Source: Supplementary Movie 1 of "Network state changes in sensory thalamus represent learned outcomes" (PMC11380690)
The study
The authors train head-fixed male C57BL/6J mice on a Go/Nogo task with a 12 kHz tone and a drifting grating, one predicting a soy milk reward and the other not, and image neurons in the auditory thalamus (medial geniculate body, MGB) during learning.

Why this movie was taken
It illustrates repeated deep-brain imaging in one example mouse, in the naive (day 1) and expert (day 9) stages. Left: camera view of the mouse's head and the retractable lick spout, with a printed label for the trial period or outcome (e.g. ITI, inter-trial interval; Hit, correct lick to the Go cue). Right: two-photon view through an implanted GRIN lens of MGB neurons expressing the calcium sensor jGCaMP7s (grey, brighter when calcium rises). A trial has a 2 s stimulus or blank, a 2 s delay and a 1.5 s response window when the spout moves forward. Images were acquired at about 30 Hz; playback speed, scale and where the days switch are not known.

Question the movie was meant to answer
Can the same field of MGB neurons be imaged in both training stages, and what do neurons and mouse do during trials?

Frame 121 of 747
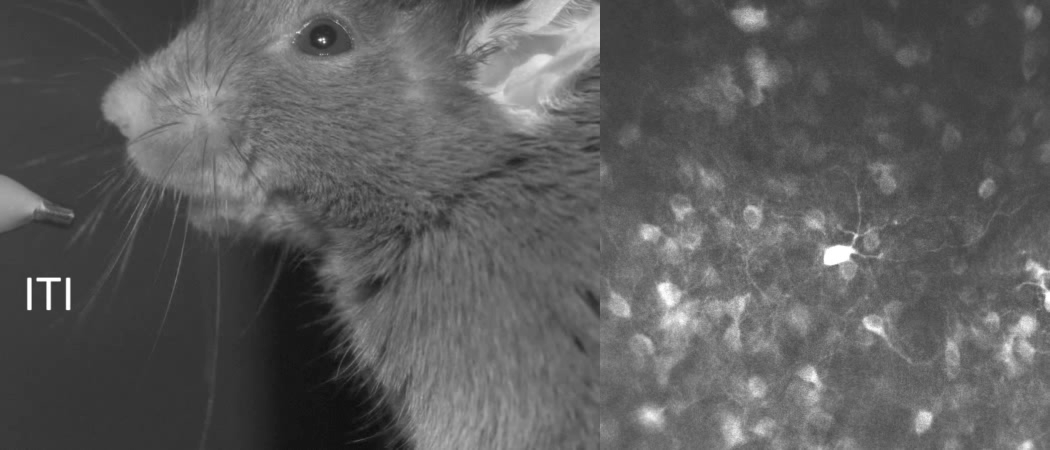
The medial geniculate body (MGB) is the auditory station of the thalamus: its neurons receive sound-driven input from the inferior colliculus and pass it to auditory cortex, and parts of it also project to the amygdala and striatum. Cortical feedback and thalamic reticular inhibition adjust this transfer, so MGB activity can depend on context as well as sound. The experiment asks what these neurons do as a tone or grating comes to predict soy milk, and whether the same cells can be followed from naive to expert. Spikes let calcium into the soma, and jGCaMP7s reports this with high sensitivity but a slow decay. The opening card places this recording in the naive phase, day 1, and calls it a Hit trial.

The mouse is now between trials but already moving its face: its eye is open, its lower jaw has dropped a little and its whiskers point forward, although no tongue shows and the spout sits out of tongue reach. Dozens of MGB somata are resolved, several as rings because the sensor is largely excluded from the nucleus. One neuron is far brighter than its neighbours, with its dendrites visible. It may be firing spontaneously, but strong sensor expression or chronically raised calcium would look the same in one frame. Most others are dim to moderate, a baseline for later comparison.

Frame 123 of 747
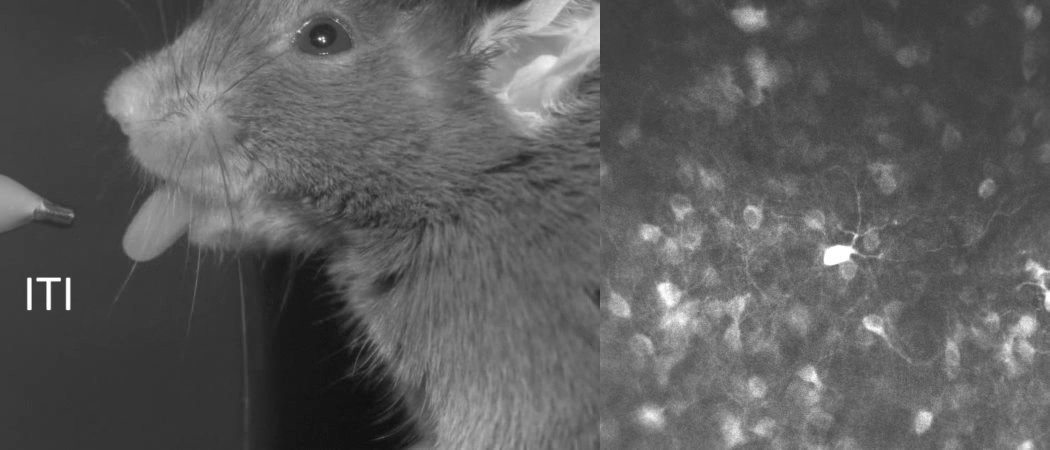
The mouse licks at empty air: its jaw has dropped and the tongue extends well out of the mouth, although the trial is still in the ITI and the spout stays back, beyond the tongue tip. No reward can be collected, so this lick may be anticipatory, left over from an earlier reward, or spontaneous; one protrusion cannot say which. In rodents, brainstem rhythm circuits coordinate the trigeminal motor neurons that open the jaw with the hypoglossal motor neurons that push out the tongue, typically several times per second. The whiskers also sit farther back, so the movement involves more of the face than the tongue.

The MGB neurons show no matching change in jGCaMP7s signal, and the very bright cell stays equally bright. This lick therefore has no visible thalamic correlate yet, but two frames may be too brief for a calcium rise to appear, especially if the display is averaged.

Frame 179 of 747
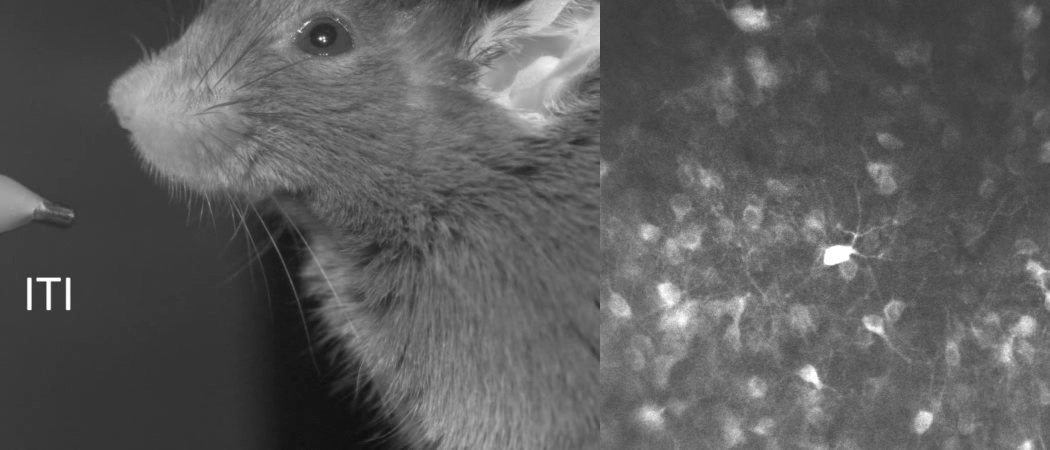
The mouse has stopped licking and settled into quiet waiting, while a few MGB neurons change their activity independently of one another. The tongue is already withdrawn two frames after the lick and the jaw closed two frames later, and the face and whiskers then hold nearly still with the spout still withdrawn. The empty lick therefore stayed a single lick rather than the start of a bout.

In the MGB, the clearest ring-shaped soma brightens within about ten frames of the lick, then fades again while the mouse sits still. It could carry a lick- or movement-related signal, though one occurrence cannot show that. A ring-shaped soma beside a neuron with a long process and another above the very bright cell become clearer only late, while a cell at the far side fades gradually. Brightening and fading cells are about equally common and most hold steady, so with no cue present this sparse, unsynchronised pattern probably reflects spontaneous thalamic firing, with slow calcium and sensor decay in the fading cells. The field stays laterally aligned, but a small change in depth could also bring some somata into view. The very bright neuron never dims, which favours high expression or chronically raised calcium over a brief burst, though its saturated signal could hide firing changes.

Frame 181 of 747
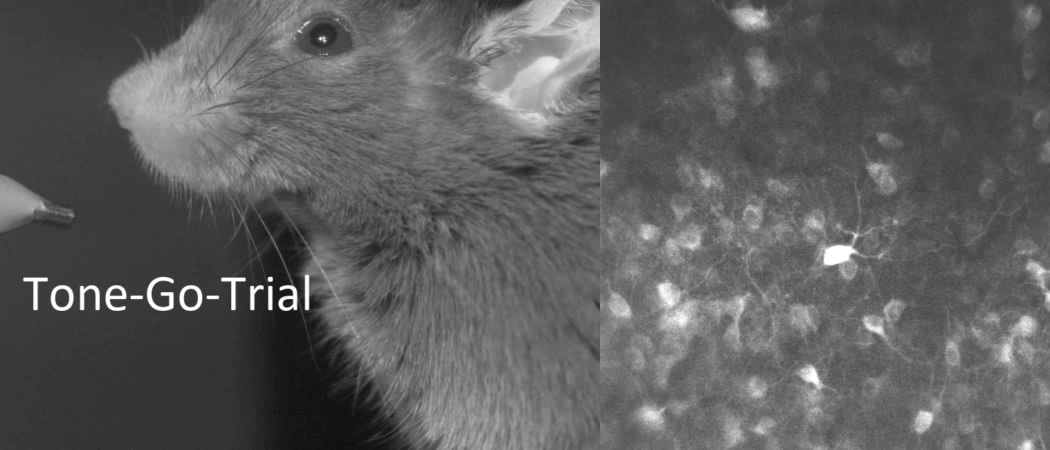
The trial has now begun, and its label tells us that for this mouse the 12 kHz tone is the rewarded Go cue. If the label marks tone onset, sound-driven spikes should already be reaching the MGB from the inferior colliculus, since in other recordings auditory thalamic neurons fire within tens of milliseconds. The jGCaMP7s signal shows no clear population response yet: nearly all somata keep the same brightness. The exception is one soma below the very bright neuron, which is already brightening. The display appears averaged over roughly 0.4 s, so its rise could be the first sign of a tone response or firing that started slightly earlier by chance. Calcium must build up and the sensor takes time to brighten, so the absence of a rise elsewhere does not mean these neurons ignore the tone.

The mouse also holds still, with its mouth closed and whiskers steady. The spout remains withdrawn, as expected before the response window, so this stillness cannot yet show whether it has learned the cue's meaning.

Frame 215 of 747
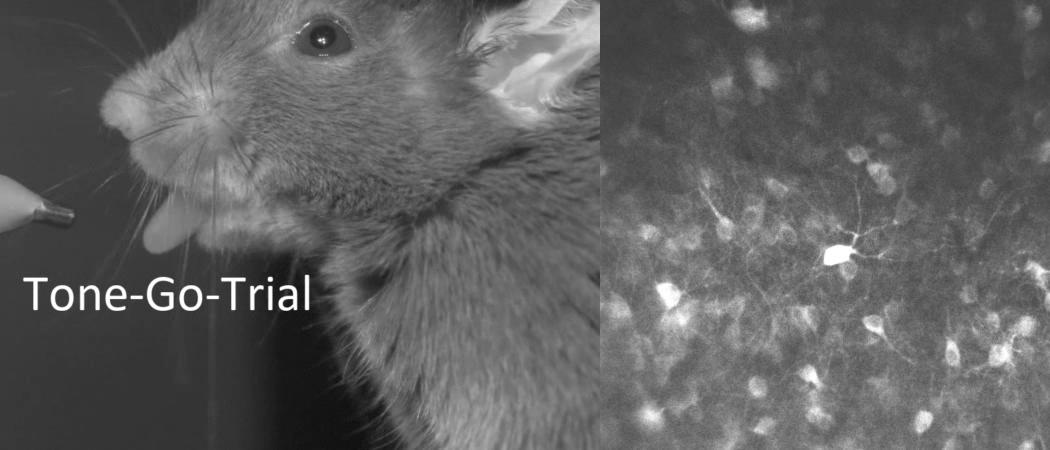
The MGB population responds during the tone while the mouse is still motionless, and only afterwards does the mouse lick. The soma below the very bright cell rises first and levels off. A soma to one side of that cell then brightens together with its dendrite, and one above it and a few at the far side of the field follow, while the surrounding neuropil brightens too. The mean signal is halfway up about 0.4 s into the tone, and brightening somata outnumber fading ones by about four to one, whereas the two were balanced between trials. The whiskers start to move only about 1 s after the tone label appears, so licking or whisking cannot have started this rise. Tone-driven input is the likeliest cause, although one trial cannot exclude a chance fluctuation. The very bright cell keeps its outline and the field does not slide, so a focal shift explains the few fading cells better than it explains the widespread gain.

The whiskers then swing forward, the jaw opens and the tongue comes out, while the spout remains withdrawn. This early lick may reflect reward expectation, but the earlier empty lick between trials means it is not proof of learning. No further MGB change clearly accompanies it.

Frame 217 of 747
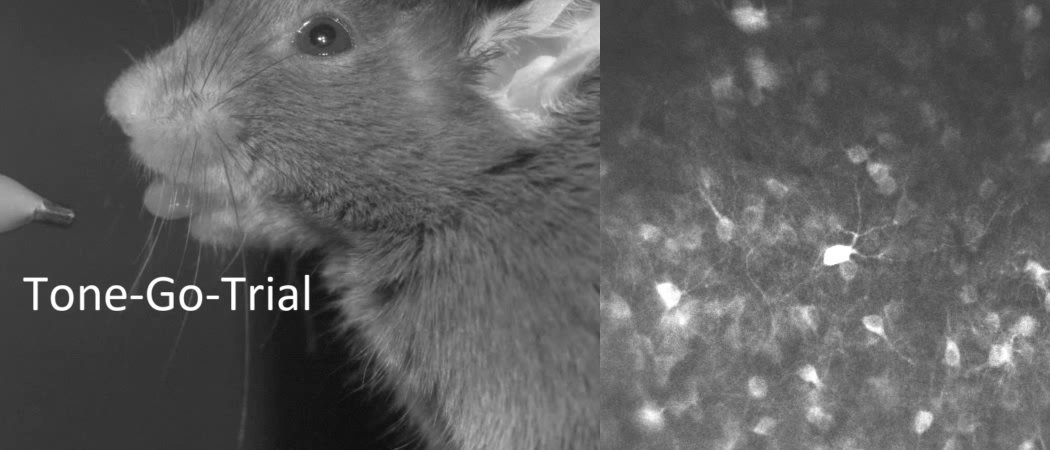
The mouse is partway through the cycle of a single lick. Its tongue no longer reaches far down and forward; the visible part is shorter and lifted toward the upper lip, while the jaw stays open. This is most likely retraction, when brainstem circuits shift hypoglossal drive from the muscles that push the tongue out to those that pull it back, but the start of a second protrusion could look similar. The whiskers also sweep backward and the nose shifts slightly, so whisking and licking movements change together, as they often do in rodents. The spout is still withdrawn, so the mouse cannot collect milk yet.

The MGB neurons keep essentially the same jGCaMP7s pattern, and the cells that brightened before the lick are still bright. This adds no evidence for a signal tied to tongue or whisker movement, but so brief an interval, blurred by slow sensor decay, cannot exclude one.

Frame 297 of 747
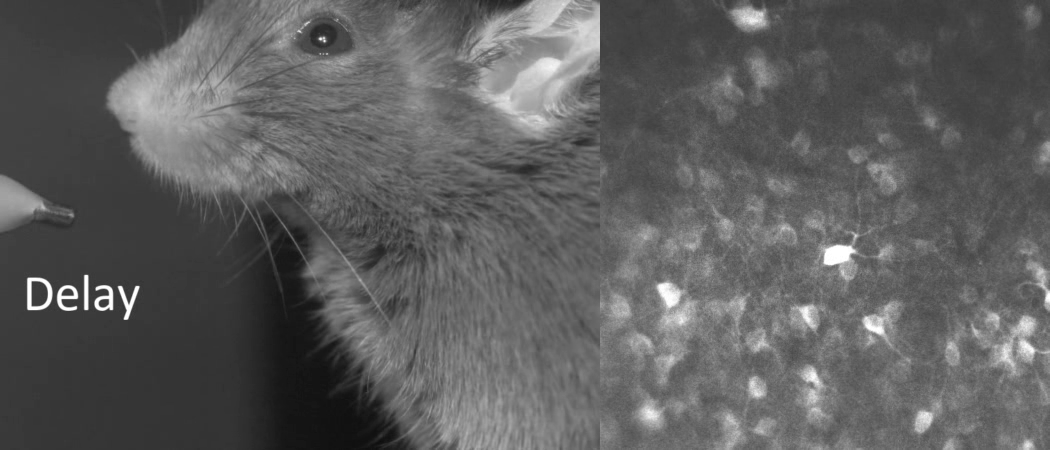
The mouse abandons its early lick and waits through the delay, while the MGB population stays raised past the end of the tone and then declines. Its tongue is in two frames after the last view and its whiskers swing back while the tone label is still on; then its face stays nearly still and the spout remains withdrawn. The tone label lasts 60 frames, which fits 2 s at 30 Hz, so the movie plays in real time. The lick therefore came about a second into the cue and was a single protrusion.

In the MGB, the mean signal peaks about half a second into the delay. The soma below the very bright neuron, already raised since tone onset, takes a second step up just after the tone ends, and a few others join it, with no matching facial movement. This could be a response to tone offset, activity outlasting the tone, or expectation. From then on fading cells outnumber brightening ones by about six to one. The neuron with the long process and the two far-side somata that had brightened during the tone fade back, as expected if firing falls and the sensor decays slowly. The very bright neuron's dendrites also fade, so a small depth change may add to this, but so general a decline looks mainly like falling calcium.

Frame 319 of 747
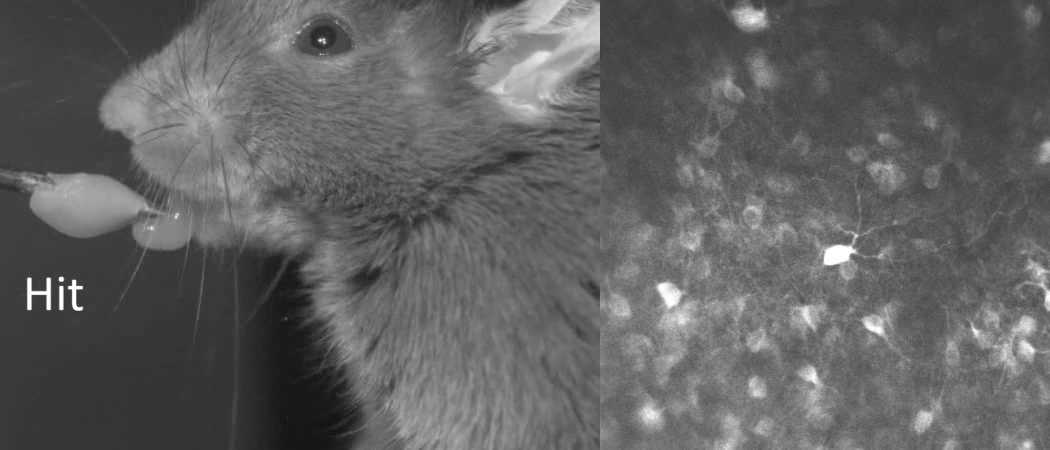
The mouse converts waiting into reward-directed licking, scored as a Hit, and milk is released. The spout starts forward first, with the mouth closed; the whiskers then sweep forward, and the tongue meets the spout about ten frames after it started to move, roughly a third of a second. Spout motion, seen, heard or felt by the whiskers, could therefore trigger the lick, so a Hit alone does not prove that the mouse used the tone. After this first contact the tongue is withdrawn, and a round, glinting drop swells below the spout tip. The reward therefore follows the lick rather than waiting for it. The tongue then returns into the drop.

In the MGB, the ring-shaped soma brightens from the time the spout starts to move, as it did around the empty lick between trials. It had not brightened with the lick during the tone, so it does not simply follow the tongue; it could respond to the spout, to contact or to reward. The mean signal rises slightly around contact, mostly in the neuropil, while other somata gain and lose in similar numbers and a few below the bright cell dim. Licking may move the brain in depth, so those paired changes are less secure than the ring-shaped cell's rise.

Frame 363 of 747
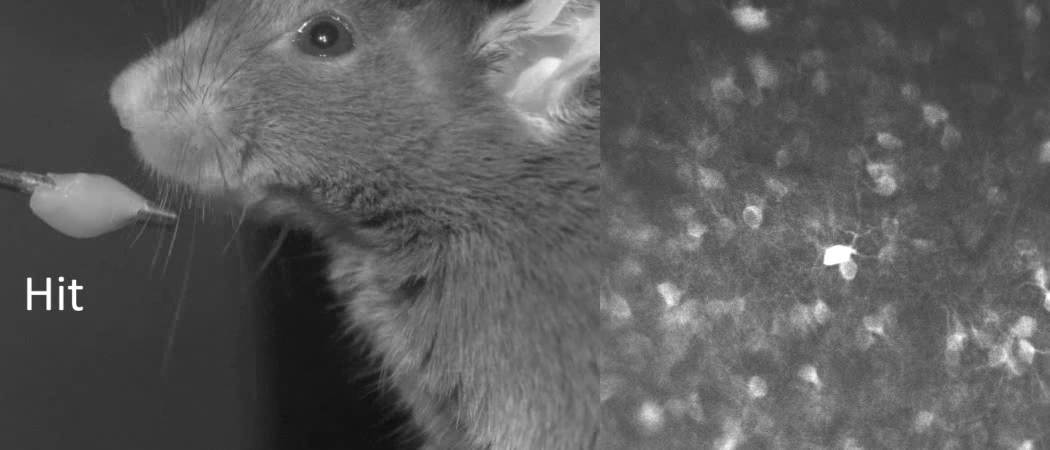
The mouse drinks its reward in a rhythmic lick bout that goes on after the milk has gone. The drop is taken within a few frames, a last wet bead leaves the tip within about half a second of contact, and the tongue then keeps returning to a spout that looks clean. Protrusions follow one another about every four frames, near 7.5 per second, then slow slightly; trained head-fixed mice usually lick at 4 to 9 per second (PMC11870073). The tongue is out one view before the end and back in at the end, so the bout has not clearly stopped. The jaw closes as the throat, pinna and neck shift, perhaps with a swallow that is not resolved.

In the MGB, the small rise seen at contact peaks and then subsides, and fading somata outnumber brightening ones about two to one. The soma touching the underside of the very bright neuron brightens gradually through licking, while that neuron's long dendrites fade and somata toward the ear of the field emerge. This pairing suggests that some of the change is depth movement during licking. The ring-shaped soma brightens further during the middle of the bout, then eases. Its rise has now accompanied both spout arrival and licking, but one trial cannot exclude motion.

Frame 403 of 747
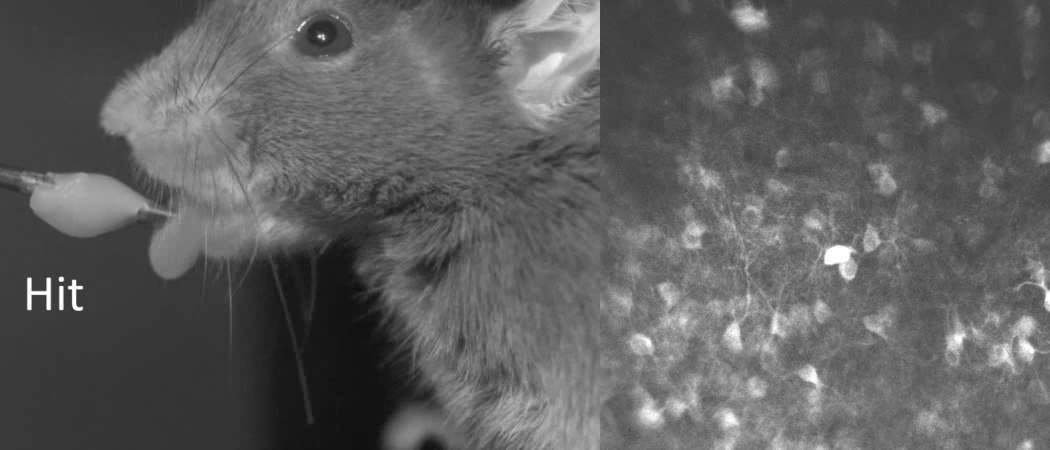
The mouse pauses for about a third of a second and then resumes licking at a spout with no visible milk. Its whiskers sweep forward, the jaw drops, and the tongue reaches the spout and then protrudes several more times, often hanging long below the tip, while a forepaw rises into view around the first new contact. The mouse is probably checking for more or taking residue. This licking starts about 1.9 s after the first contact, so it reflects consumption or exploration rather than the choice itself.

In the MGB, signal rises again across much of the field: brightening somata outnumber fading ones by nearly three to one, and the mean climbs back close to its level during the tone. A pair of process-bearing cells and their long fibre strengthen most, followed by the soma beside the very bright cell. They stay visible as the tongue moves in and out, so their signal does not follow single licks. Movement- or reward-related firing summed by a slow sensor could do this without any tone, and in another Go/Nogo study body movements also raised MGB calcium signals (PMC7371423). The ring-shaped soma and several ear-side cells fade meanwhile and the bright neuron's outline changes, so posture-related depth movement probably contributes as well.

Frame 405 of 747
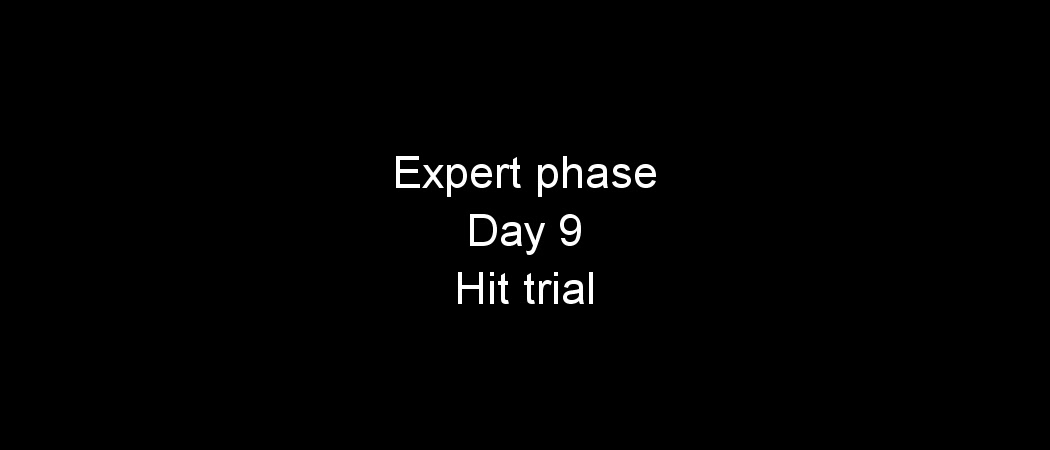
No physiology is recorded in this interval: the mouse's trial is cut off while its tongue is still out at the spout, and the movie announces a Hit trial from day 9, the expert phase. The trial just seen was the naive day 1 trial named on the opening card. This weakens the idea that its lick during the tone reflected learned expectation, and makes spout-triggered or exploratory licking a likelier route to that Hit. It also means that the rise of MGB signal during the tone was present on the first day, so it need not depend on training.

About eight days of training now separate the two recordings. In other studies, MGB neurons change their responses as sounds gain meaning, through altered synaptic input, cortical feedback or neuromodulation; nothing here yet shows that. If the very bright neuron and its neighbours reappear in the same arrangement, that would support following the same cells. Their brightness alone will be a poor guide to learning, since sensor expression and focal depth can also change between days. Timing relative to tone, delay and licking will be more informative.

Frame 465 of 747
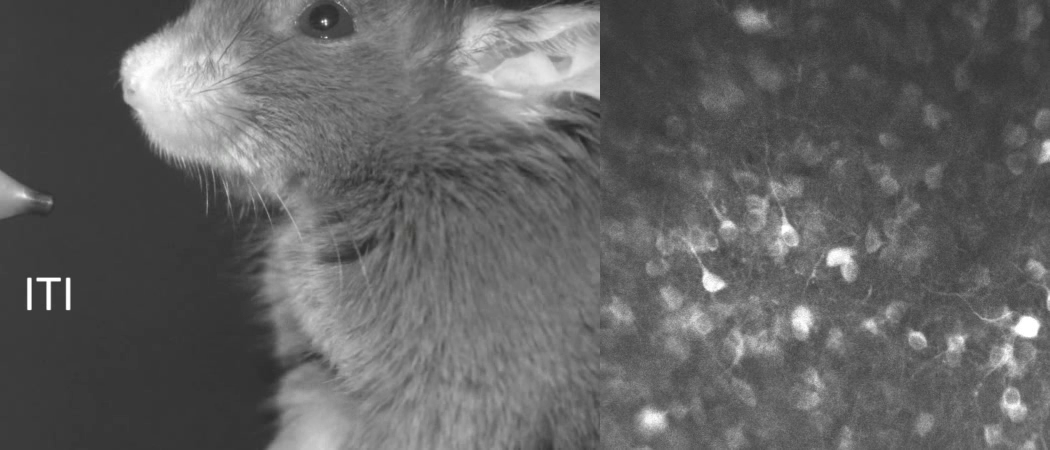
The expert mouse is waiting between trials, and its MGB neurons give a new baseline about eight days after the naive one. Its eye is open, its mouth closed and its whiskers lie back, with the spout out of reach. This one quiet moment does not show that training has suppressed empty licking.

In the MGB, a very bright neuron again extends thin dendrites, with a ring-shaped soma nearby and process-bearing neurons farther across the field. These landmarks fit those described on day 1, so this is probably the same region, though each cell's identity still needs careful registration. Several neurons now rival the brightest cell, whereas earlier it stood far above its neighbours. They could be firing spontaneously or have raised resting calcium, but continued jGCaMP7s accumulation, a different focal depth or display scaling could produce the same pattern. With no cue present, their brightness cannot be called a learned response; changes from this baseline during the tone will be more telling.

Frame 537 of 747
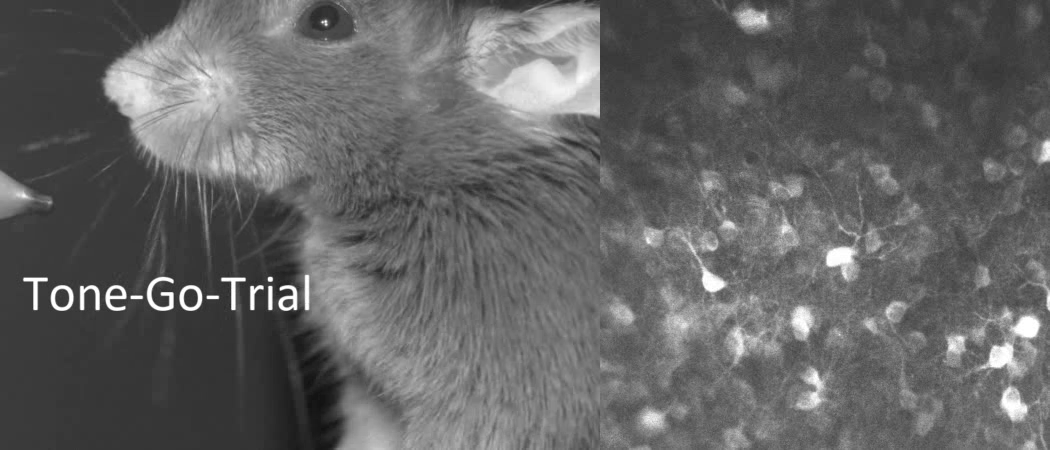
The expert mouse answers the tone almost at once with a whole-face movement, and its MGB population brightens as it does so. It waits with its whiskers back to the end of the ITI. About four frames after the tone label appears, some 0.13 s, the whiskers sweep forward and the snout pushes ahead, and a forepaw reaches out briefly beneath the chest. No tongue is visible and the spout is still withdrawn, so spout motion cannot have triggered this. In the naive trial the face moved only about 1 s into the tone. The faster start could reflect learned expectation, arousal or startle, and one trial cannot show learning.

In the MGB, the mean signal starts up within a few frames of the tone and is halfway to its maximum after about a third of a second. Nearly half of the somata brighten over this short time and almost none fade, and the neuropil brightens with them. The very bright neuron's outline changes little more than it did during the quiet ITI, so a depth shift does not explain this one-sided gain well. Sound-driven firing is a likely cause, but because movement begins so early here, a movement-related contribution cannot be separated from the tone.

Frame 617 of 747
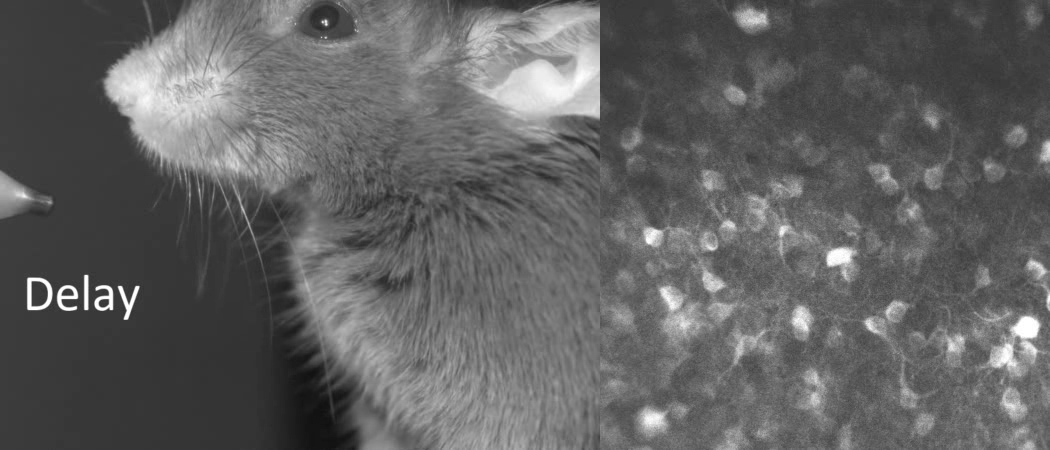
The expert mouse now withholds licking and waits, while its MGB response to the tone peaks and then wanes. The whiskers swing back within a few frames and stay back through the rest of the tone and into the delay, with the mouth closed and the spout withdrawn. The whole-face movement was therefore brief and led to no visible lick, unlike the naive trial's lick during the tone. This fits learned timing, but one trial per stage cannot show it.

In the MGB, the mean signal reaches its maximum about 0.7 s after tone onset, after the large whisker sweeps have ended, and then falls through the late tone and the delay. The ring-shaped soma follows that course. A soma near the neuron with the long process emerges late in the tone and stays bright into the delay, and one toward the field's edge brightens during the tone and again during the delay, so ongoing whisking does not explain them; tone-driven or expectation-related firing could. The long-process neuron fades in the delay, and two somata toward the ear of the field appear. Most of the fading is probably falling calcium after the tone, since losses now outnumber gains two to one. Slow depth drift may add to it, because some cells come into view as others go.

